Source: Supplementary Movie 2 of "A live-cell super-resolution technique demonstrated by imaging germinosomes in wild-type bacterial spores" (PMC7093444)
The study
The authors combine annular illumination with rescan confocal microscopy, a single-scan super-resolution method, and use it to film germinant receptor proteins in live Bacillus subtilis spores with an intact, autofluorescent coat.

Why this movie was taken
It follows one spore of strain PS832_GerKB-sGFP (wild-type background, germinant receptor subunit GerKB fused to sGFP) on an agarose pad with the germinant mixture AGFK (asparagine, glucose, fructose, potassium). Left: montages of 36 time points, 9 per row, read left to right; phase contrast (grey) above, fluorescence (green, GerKB-sGFP plus coat autofluorescence) below. Phase brightness reflects the refractive index of the spore core. Right: surface plot of the fluorescence channel, 1.8 by 1.8 µm, vertical axis 0 to 121. The red boxes appear to mark the time point plotted. Frames are 5 min apart, 0 to 175 min; each fluorescence image averages 8 scans. The sporulation medium is not stated for this spore.

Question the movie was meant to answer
How is the GerKB-sGFP signal distributed within a single spore, and does its position or intensity change over time after exposure to germinant?

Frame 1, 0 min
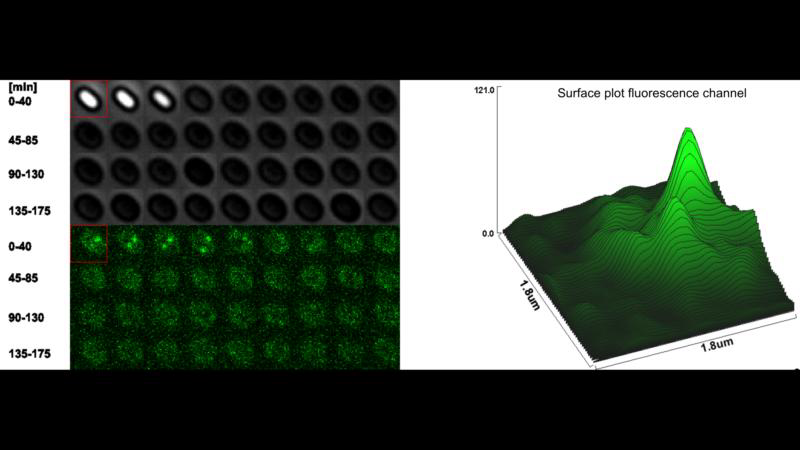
The spore is still dormant, although it now sits with AGFK. Its core is bright in phase contrast, so it remains dehydrated and highly refractile, as expected of a core packed with calcium dipicolinate (CaDPA). Around the core lie the inner membrane, a peptidoglycan cortex and the protein coat. GerKB is an integral membrane subunit of the GerK receptor, which earlier work places in the inner membrane, clustered with other receptors in a "germinosome" that depends on the scaffold protein GerD. AGFK sensing needs GerK and GerB together. Once they commit the spore, monovalent cations and then CaDPA leave, the latter through SpoVA channels; CwlJ and SleB digest the cortex, and the core takes up water and turns phase-dark.

GerKB-sGFP appears concentrated rather than spread around the membrane: one steep peak stands off-centre in the spore, joined to a lower shoulder. That fits a main receptor cluster with a smaller one beside it, or one uneven cluster; a local coat contribution cannot be excluded. The broad, low signal beneath is probably mostly coat autofluorescence, perhaps with some dispersed receptor. The experiment asks whether this cluster moves, disperses or fades as the spore germinates, and whether that happens before or after the core hydrates.

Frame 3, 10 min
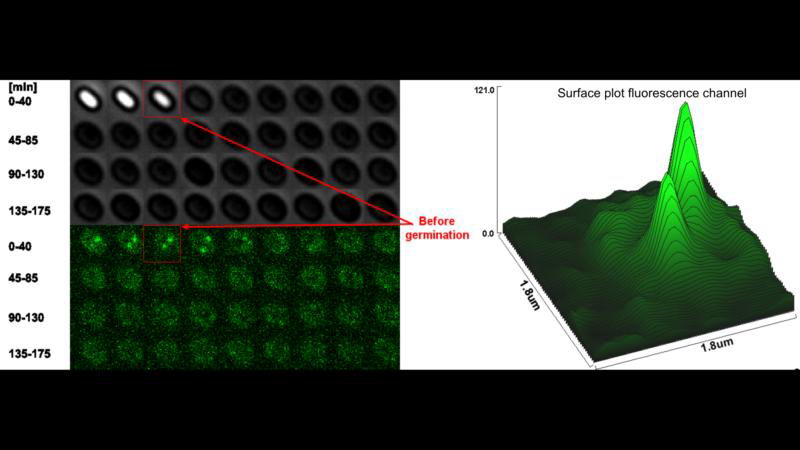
The spore is still before its main germination transition at 10 min, but its core has started to change. It stays phase-bright, yet its brightly refractile area is about a third smaller than at 0 and 5 min. In other spores, slow CaDPA leakage precedes rapid release; that could explain the dimming, though a small focus shift could too.

GerKB-sGFP remains clustered. The earlier shoulder has stood as a separate peak since 5 min, about 0.4 µm from the main one, making two neighbouring clusters more likely than one uneven cluster. The smaller cluster brightened between 0 and 5 min and stays brighter; the main peak rises in the surface plot but not in the montage, so its gain is less certain. New receptor synthesis is unlikely in a dehydrated core. In other spores, GerKB foci brighten toward germination and peak around the fall in refractility, without new synthesis, probably because the membrane around them changes state (PMC8943000). Better focus or noise could also explain one step. AGFK exposure has therefore not dispersed the clusters while the core is still bright; if signalling has begun, it did so with them intact.

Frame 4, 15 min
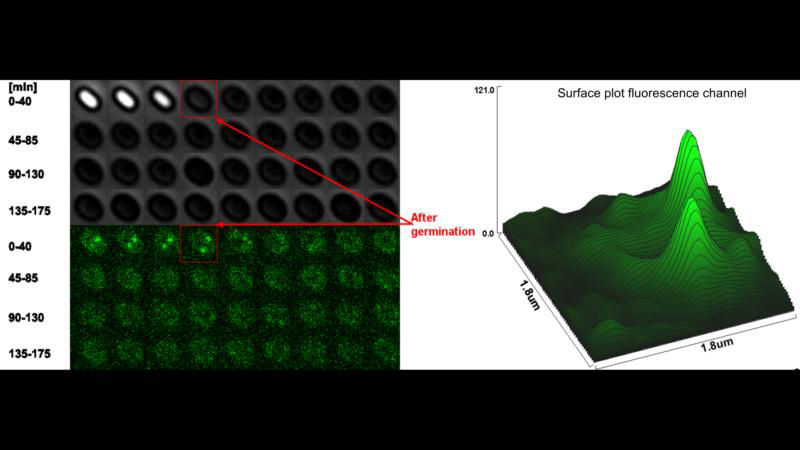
The spore germinates in this interval: its core falls from phase-bright to darker than the surrounding medium within five minutes, after at least ten minutes of brightness. Such an abrupt loss of refractility means that CaDPA has left and water has entered. The core is not yet fully dark, however, but a grey at about 60% of the background level. In single-spore work on a related species, CaDPA release gives about 70% of the fall in refractility and cortex digestion completes it some minutes later (PMC3772816), so this spore has probably released its CaDPA and is still digesting its cortex. Its outline has widened by about 14%, from roughly 1.07 to 1.22 µm, at unchanged length, as expected of a core that is swelling. The fall strengthens the case that the 10 min dimming was early CaDPA leakage.

GerKB-sGFP outlasts this transition as two clusters, so neither commitment nor the initial hydration required them to disperse. In the surface plot the main peak has dropped by roughly a quarter, while the smaller one is less changed. The clusters also sit farther apart, about 0.63 µm against 0.44 µm at 10 min, with a deeper valley between them. The expanding inner membrane probably carried them apart, though spore tilt could contribute. The main peak's loss could reflect loosening receptors, bleaching or defocus.

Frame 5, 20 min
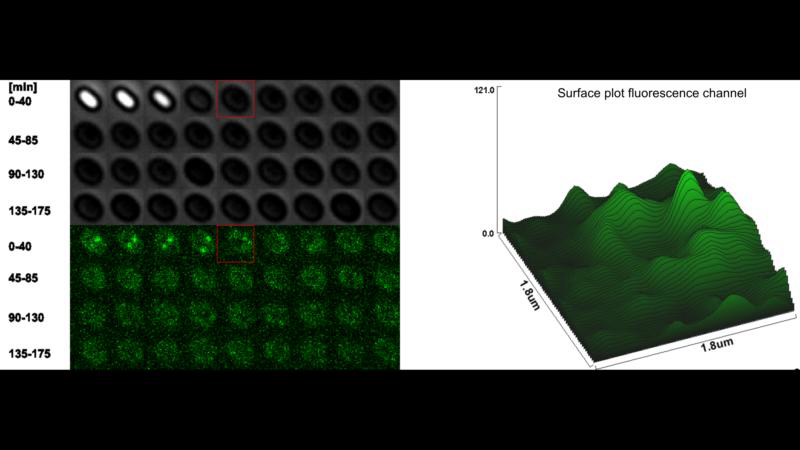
The germinated spore loses its GerKB-sGFP clusters while its core completes hydration. The core was still grey at 15 min and is now almost black, and the spore has widened slightly again, to about 1.27 µm. In other spores this last fall in refractility marks the end of cortex digestion and full core swelling (PMC3772816), so cluster loss coincides with that late step and follows the main CaDPA release. The smaller cluster can no longer be picked out; a weaker peak, at roughly half its height at 10 min, remains at the main one's site. Low mounds have risen elsewhere in the spore, and signal away from the cluster sites is about a quarter higher than at 15 min, which suggests that some receptor is spreading through the inner membrane. The spore's total signal nonetheless falls by about a fifth, so spreading within the imaged plane does not account for all of the loss.

In other work, inner membrane lipids are nearly immobile in dormant spores, become mobile on germination, and the membrane expands as the core swells. The receptors were probably freed to diffuse, perhaps out of the focal plane, as GerD-dependent packing loosened. The core's known pH rise on germination should not dim sGFP, so it is an unlikely cause. Bleaching or degradation could add to the loss, and defocus or tilt could hide a cluster; noise and coat autofluorescence could account for some mounds.

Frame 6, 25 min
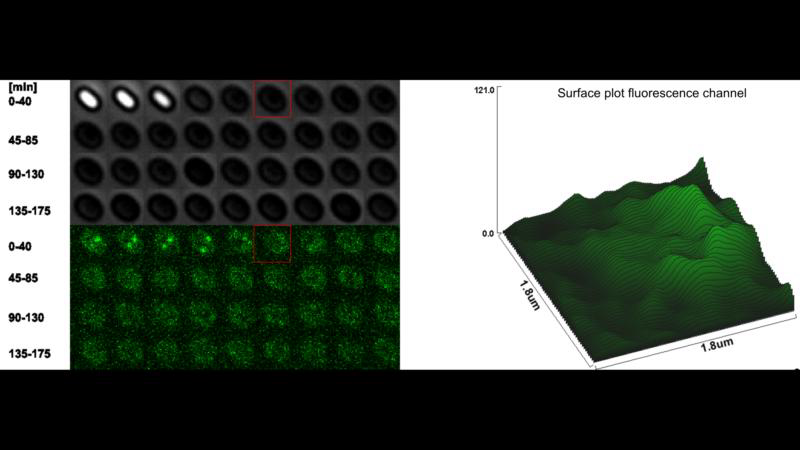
The germinated spore no longer has a compact GerKB-sGFP cluster: the peak that survived at 20 min has flattened into broad mounds, while the core stays phase-dark. The highest mound is still at the main cluster's site, and the pattern as a whole still resembles that at 15 and 20 min, so this is probably a last remnant of the cluster. Both compact clusters are therefore lost within about ten minutes of the first dark-core image, and the main one fades through intermediate heights. That makes temporary defocus or tilt a weaker explanation than it was at 20 min. The sharp spike at the far corner of the plotted field is low when measured from its own floor and lies beyond the spore, so it is noise rather than a moved cluster.

Receptors probably spread through the now fluid, enlarged inner membrane until they sank toward coat autofluorescence. Steady bleaching fits poorly with clusters that held through 10 min, although hydration could make sGFP bleach faster. In other work, the A subunits of germinant receptors keep their level in germinated spores, but membrane-bound C subunits, including GerKC, and GerD fall about twofold or more, and GerKB could not be measured (PMC3994143). Loss of the scaffold and of a partner subunit would suit dispersal; this signal cannot distinguish it from loss of GerKB itself.

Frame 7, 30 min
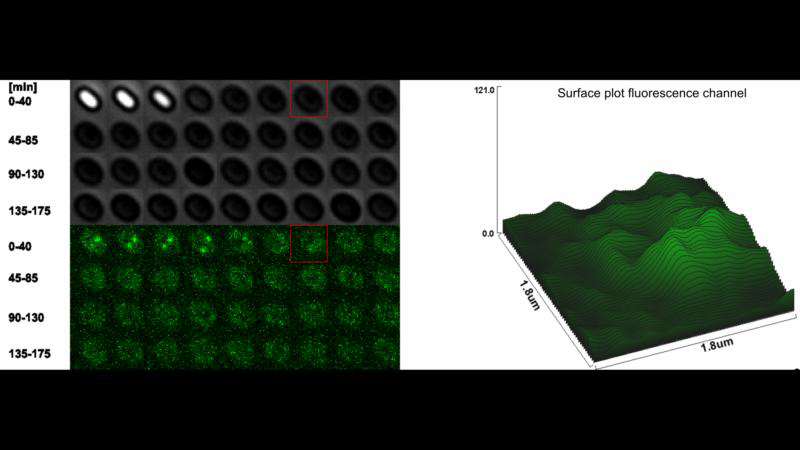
The germinated spore has settled into its post-germination state: its core stays phase-dark and hydrated, and GerKB-sGFP has not gathered back into a compact cluster. The remnant at the main cluster's site has now sunk to the level of the rest of the spore. A broad rise stands instead near where the smaller cluster was at 15 min, far lower and wider than the original peaks. It could be photon noise on coat autofluorescence, but a loose patch of receptor is also possible, because the pattern keeps a weak resemblance to that at 25 min. The sharp spike at the edge of the field has gone, which supports reading it as noise.

The fast phase of cluster loss therefore seems to be over by about 30 min. If receptors are now dispersed in the inner membrane, their signal per area would be too close to the coat background to follow, so the remaining fluorescence cannot show how much GerKB-sGFP survives.

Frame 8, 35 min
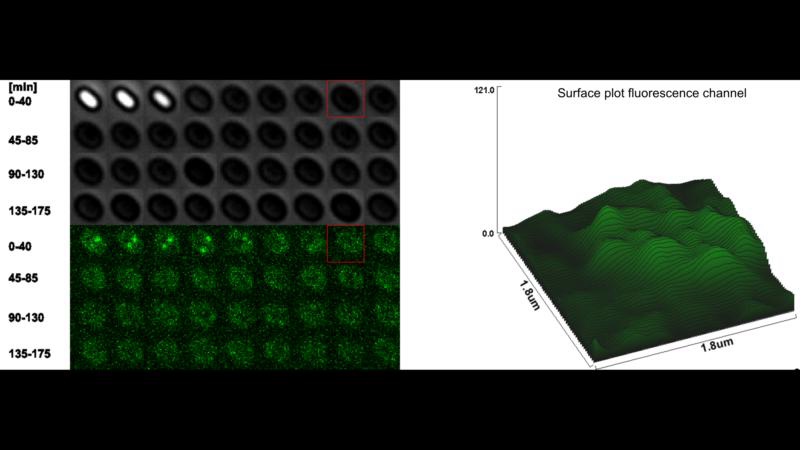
The germinated spore stays in its hydrated state, with a phase-dark core and no renewed GerKB-sGFP cluster. The broad rise at 30 min has given way to several low mounds of similar height, spread over the spore body. The faint pattern still partly matches the one five minutes earlier, so pure photon noise may not explain all of it: a loose receptor patch that is spreading further, or uneven coat autofluorescence, could leave such a trace. The mounds are too low to decide between them.

What persists is a low signal over the whole spore, which would fit coat autofluorescence plus receptor dispersed in the inner membrane, in proportions this channel cannot separate. The spore also shows no clear elongation, so there is no sign of outgrowth yet. The loss of the clusters therefore accompanied germination itself and did not require growth of a new cell.

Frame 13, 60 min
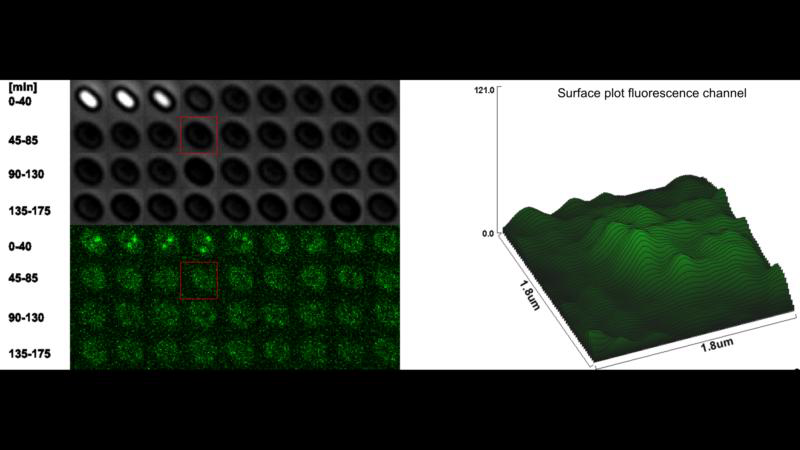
The germinated spore shows no new event between 35 and 60 min: its core stays phase-dark and hydrated, and GerKB-sGFP forms no lasting cluster. Taller mounds rise at 40 min but are gone by 45 min, and the broad ridge at 60 min is no larger than this flicker, so neither is good evidence that receptors are regrouping.

The low signal over the spore body shows no clear decline across these 25 minutes. Whatever removed the clusters was therefore a brief step tied to germination, not a slow decay still running. A steady floor fits coat autofluorescence, with any dispersed receptor hidden in it.

The lack of new clusters is also expected from other work: the receptor genes are transcribed in the developing forespore under sigma-G, so a germinated spore probably makes no replacements. The spore still does not elongate, so outgrowth, which needs new macromolecular synthesis, is not yet visible.

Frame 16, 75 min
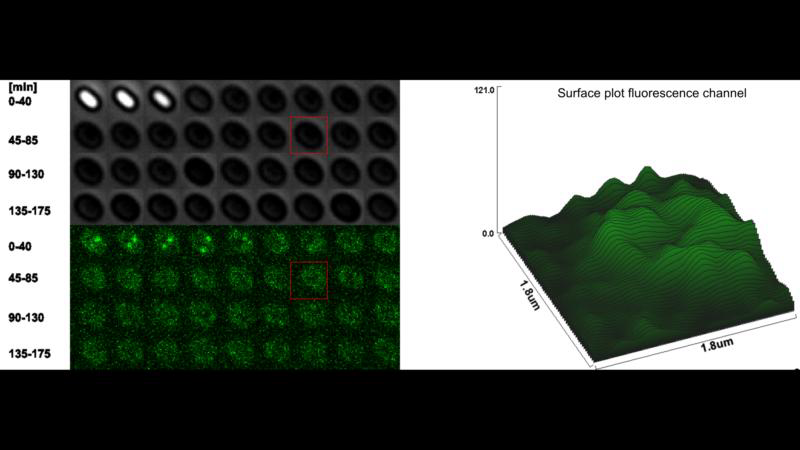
The germinated spore shows no new event between 60 and 75 min: its core stays phase-dark and hydrated, and GerKB-sGFP does not regroup. The ridge at 60 min gives way to different mounds at 65 and 70 min, then to a broad, lumpy dome over the spore body at 75 min. Since no mound keeps its place, and the dome is only slightly higher than earlier flicker, it is better read as coat autofluorescence with noise, perhaps plus dispersed receptor, than as new clustering. A small focus change could also lift it.

The spore has now been phase-dark for about an hour without clear elongation. In rich medium, many *B. subtilis* spores would be starting outgrowth by about this time. AGFK supplies carbon and nitrogen, but the pad may lack other nutrients, so this spore is probably either still rebuilding its metabolism or nutrient-limited. Germination itself, which needs no new protein synthesis, would be complete either way.

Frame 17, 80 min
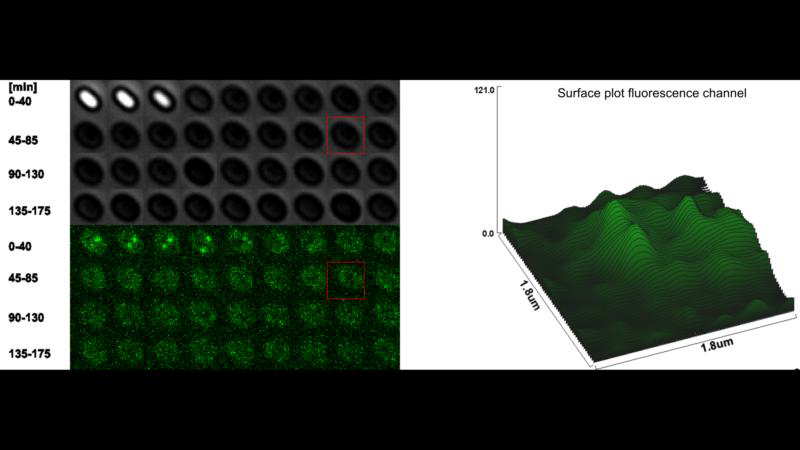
The germinated spore shows no new event between 75 and 80 min: its core stays phase-dark and hydrated, and it still does not elongate. The broad dome has broken up into a narrow ridge and a smaller separate peak. GerKB-sGFP has probably not re-clustered here, because both features stay well below the original clusters.

The ridge and peak flank a lower middle, which suits a signal from the spore's periphery, where the coat lies and where the inner membrane surrounds the core. That reading has support beyond this frame: averaged from 30 to 80 min, the fluorescence forms a hollow oval whose rim is about a third brighter than its centre. The shell is therefore probably real, while the separate peaks along it can be noise. Coat autofluorescence would give such a shell, and so would receptor dispersed in the inner membrane; at this signal level they look alike. Even with AGFK still presumably present, then, the receptor does not visibly reassemble, consistent with cluster loss being a lasting result of germination.

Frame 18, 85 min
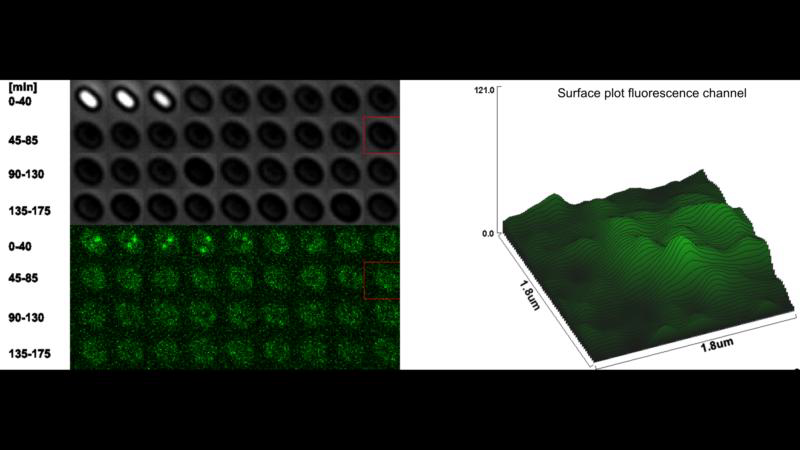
The germinated spore shows no new event between 80 and 85 min: its core stays phase-dark and hydrated, it does not elongate, and GerKB-sGFP has not re-clustered. The ridge and separate peak seen at 80 min have already been replaced by a lower group of mounds with one modest peak among them, still far below the original clusters.

The middle has largely filled in, so the two-sided pattern at 80 min was exaggerated by noise. The shell beneath it is still likely to be real, because averaged from 30 to 85 min the spore's periphery outshines its centre. The modest peak lies near the former site of the smaller cluster, but a peak of this height in one sample is within the flicker. Coat autofluorescence, or GerKB-sGFP dispersed in the inner membrane, could supply the shell. About 70 minutes after the core turned dark, the spore therefore remains germinated but without visible outgrowth.

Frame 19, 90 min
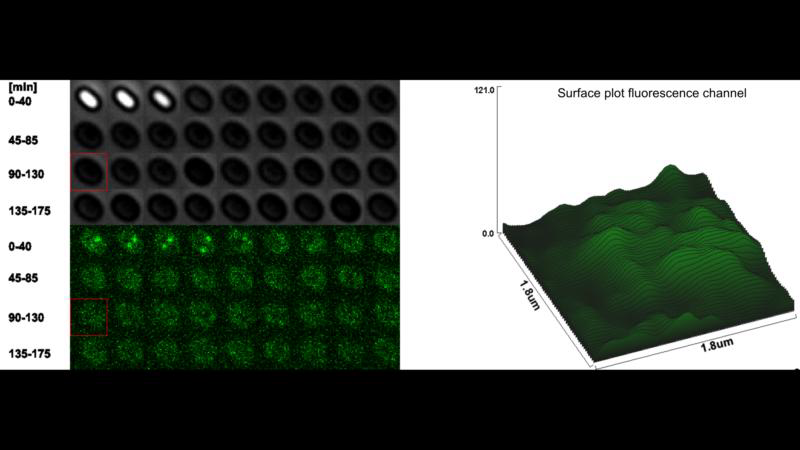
The germinated spore shows no new event between 85 and 90 min: its core stays phase-dark and hydrated, it does not elongate, and GerKB-sGFP has not re-clustered. The modest peak at 85 min has flattened, and several low mounds of similar height now spread over the spore body.

A bump at the far edge of the plotted field looks tall only because the plot is tilted; background fluctuations outside the spore reach less than half the height of the mounds within it. The spore body therefore carries real signal, most likely coat autofluorescence with an unknown share of dispersed GerKB-sGFP, and the mounds are unsteady peaks on top of it. That this signal persists about 75 minutes after the core turned dark suggests that the coat has not been shed, as expected for a spore that has germinated but shows no visible outgrowth.

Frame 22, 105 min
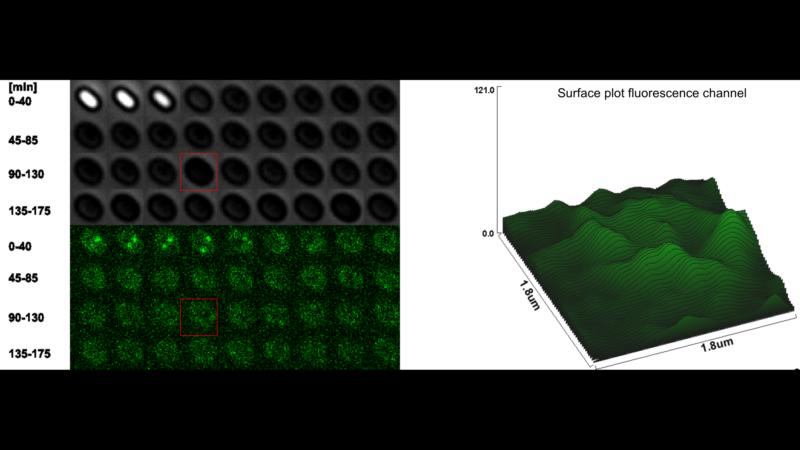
The germinated spore shows no lasting change between 90 and 105 min. Its core stays hydrated, it does not elongate, and GerKB-sGFP does not re-cluster. A narrow peak at 95 min is gone by 100 min, when others stand elsewhere, and by 105 min the tallest lies toward one side of the field. None approaches the original clusters, so they still fit noise on coat autofluorescence, with any dispersed receptor hidden beneath.

At 105 min the spore looks more evenly dark and slightly larger in phase contrast, having lost the faint inner detail of its neighbours in the series. Further core swelling could do this, but the montage shows the earlier appearance back at 110 min, and a core whose cortex has been digested should not shrink again so quickly. A brief focus shift is more likely, and it could also have altered the fluorescence pattern in that frame. Ninety minutes after the core turned dark, there is still no visible outgrowth.

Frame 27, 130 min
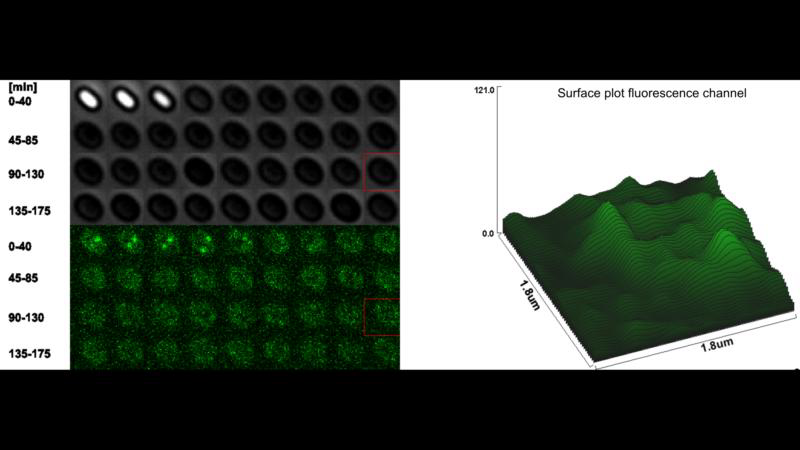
The germinated spore shows no new event between 105 and 130 min: its core stays phase-dark, it does not elongate, and GerKB-sGFP does not re-cluster. The faint inner detail lost at 105 min is back at 110 min and remains, which favours a brief focus shift over further core swelling.

The low fluorescence over the spore body is broad at 110 min, forms several mounds at 115 min and is flatter with one peak at 120 min. By 130 min separate peaks flank a lower middle, as at 80 min. The peaks stay well below the original clusters and are probably noise, but the lower middle fits the hollow oval seen when frames since 30 min are averaged: coat autofluorescence around the core, with some receptor perhaps dispersed in the inner membrane.

The spore body also keeps its dark contrast almost two hours after hydration. A lysed cell would usually fade toward a pale ghost, so the spore has probably stayed intact. Its lack of outgrowth need not mean that it has stalled: in earlier work on minimal medium with AGFK, spores needed about 254±34 min from phase-dark to first division, and some did not grow out within five hours (PMC3607599). These images cannot test whether it is metabolically active.

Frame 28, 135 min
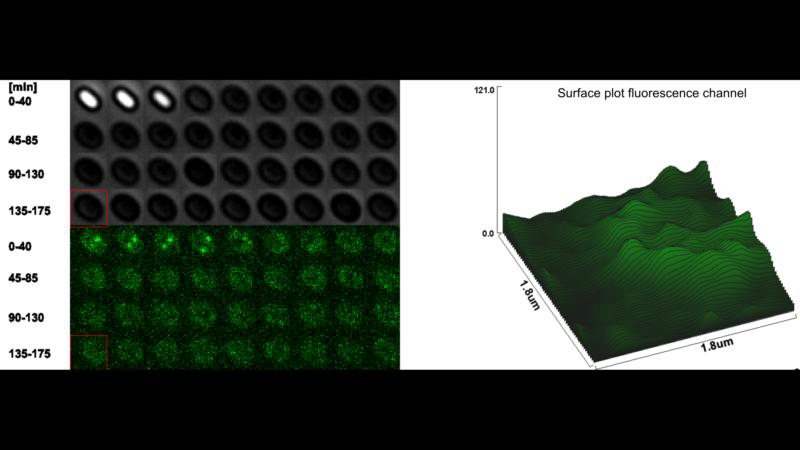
The germinated spore shows no new event between 130 and 135 min: its core stays phase-dark and hydrated, it does not elongate, and GerKB-sGFP has not re-clustered. The two peaks that flanked a lower middle at 130 min have given way to a broad, low rise with several small mounds, and the middle has filled in.

A two-sided pattern has now appeared and gone within one sample twice, at 80 and 130 min, so noise decides how clear it looks in any one frame. Averaged from 30 to 135 min, however, the periphery of the spore still outshines the centre by about a third, as a fixed shell such as the coat should. The individual peaks are therefore best read as noise on a real shell-like signal. Coat autofluorescence is its likeliest source two hours after the core turned dark, with an unknown share of receptor dispersed in the inner membrane.

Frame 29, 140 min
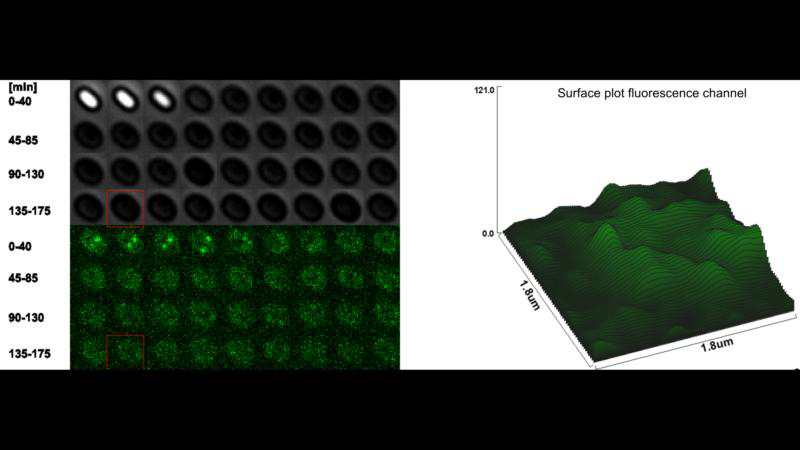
The germinated spore shows no new event between 135 and 140 min: its core stays phase-dark and hydrated, it does not elongate, and GerKB-sGFP has not re-clustered. The broad rise has broken into several mounds with one narrow peak toward one side. That peak stays far below the original clusters and, arriving within a single sample, is no larger than earlier flicker, so noise on coat autofluorescence remains the likeliest explanation.

The case for noise rests on mounds that fail to hold their place: over the last 50 minutes, the faint pattern in one sample has not predicted the next. The signal that persists over the spore body still fits a retained coat, with any dispersed receptor indistinguishable from it, in a spore that remains short of visible outgrowth.

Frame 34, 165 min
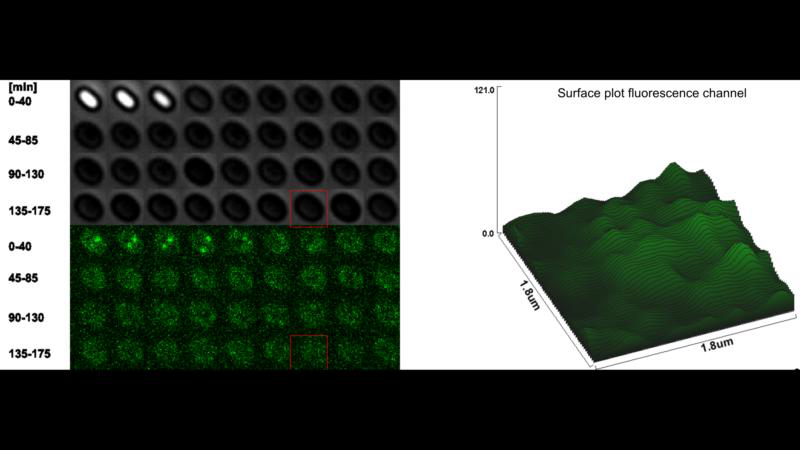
The germinated spore shows no abrupt change between 140 and 165 min: its core stays phase-dark and hydrated, it does not elongate, and GerKB-sGFP does not re-cluster. The low signal over the spore body rises into several broad mounds at 150 min and taller ones at 155 min, then is flatter again by 165 min, with one modest peak toward one side. A mound on the other side holds roughly the same place at 155 and 160 min but is gone by 165 min, which two noisy samples can produce.

In other bacteria, free membrane proteins can cross about a micrometre within seconds to minutes. Dispersed receptor should therefore look nearly even at this sampling, leaving noise on coat autofluorescence as the likelier source of the mounds.

A slow trend has built up beneath this flicker. Since 25 min the spore's outline has crept up by about 3 to 4% in length and 5% in width, and its core has become slightly less black. Gradual swelling after germination could do this, but so could slow focus drift; it is not elongation. Two and a half hours after the core darkened, the lack of outgrowth fits both slow outgrowth and nutrient limitation, since spores on minimal medium with AGFK took about four hours from phase-dark to first division (PMC3607599).

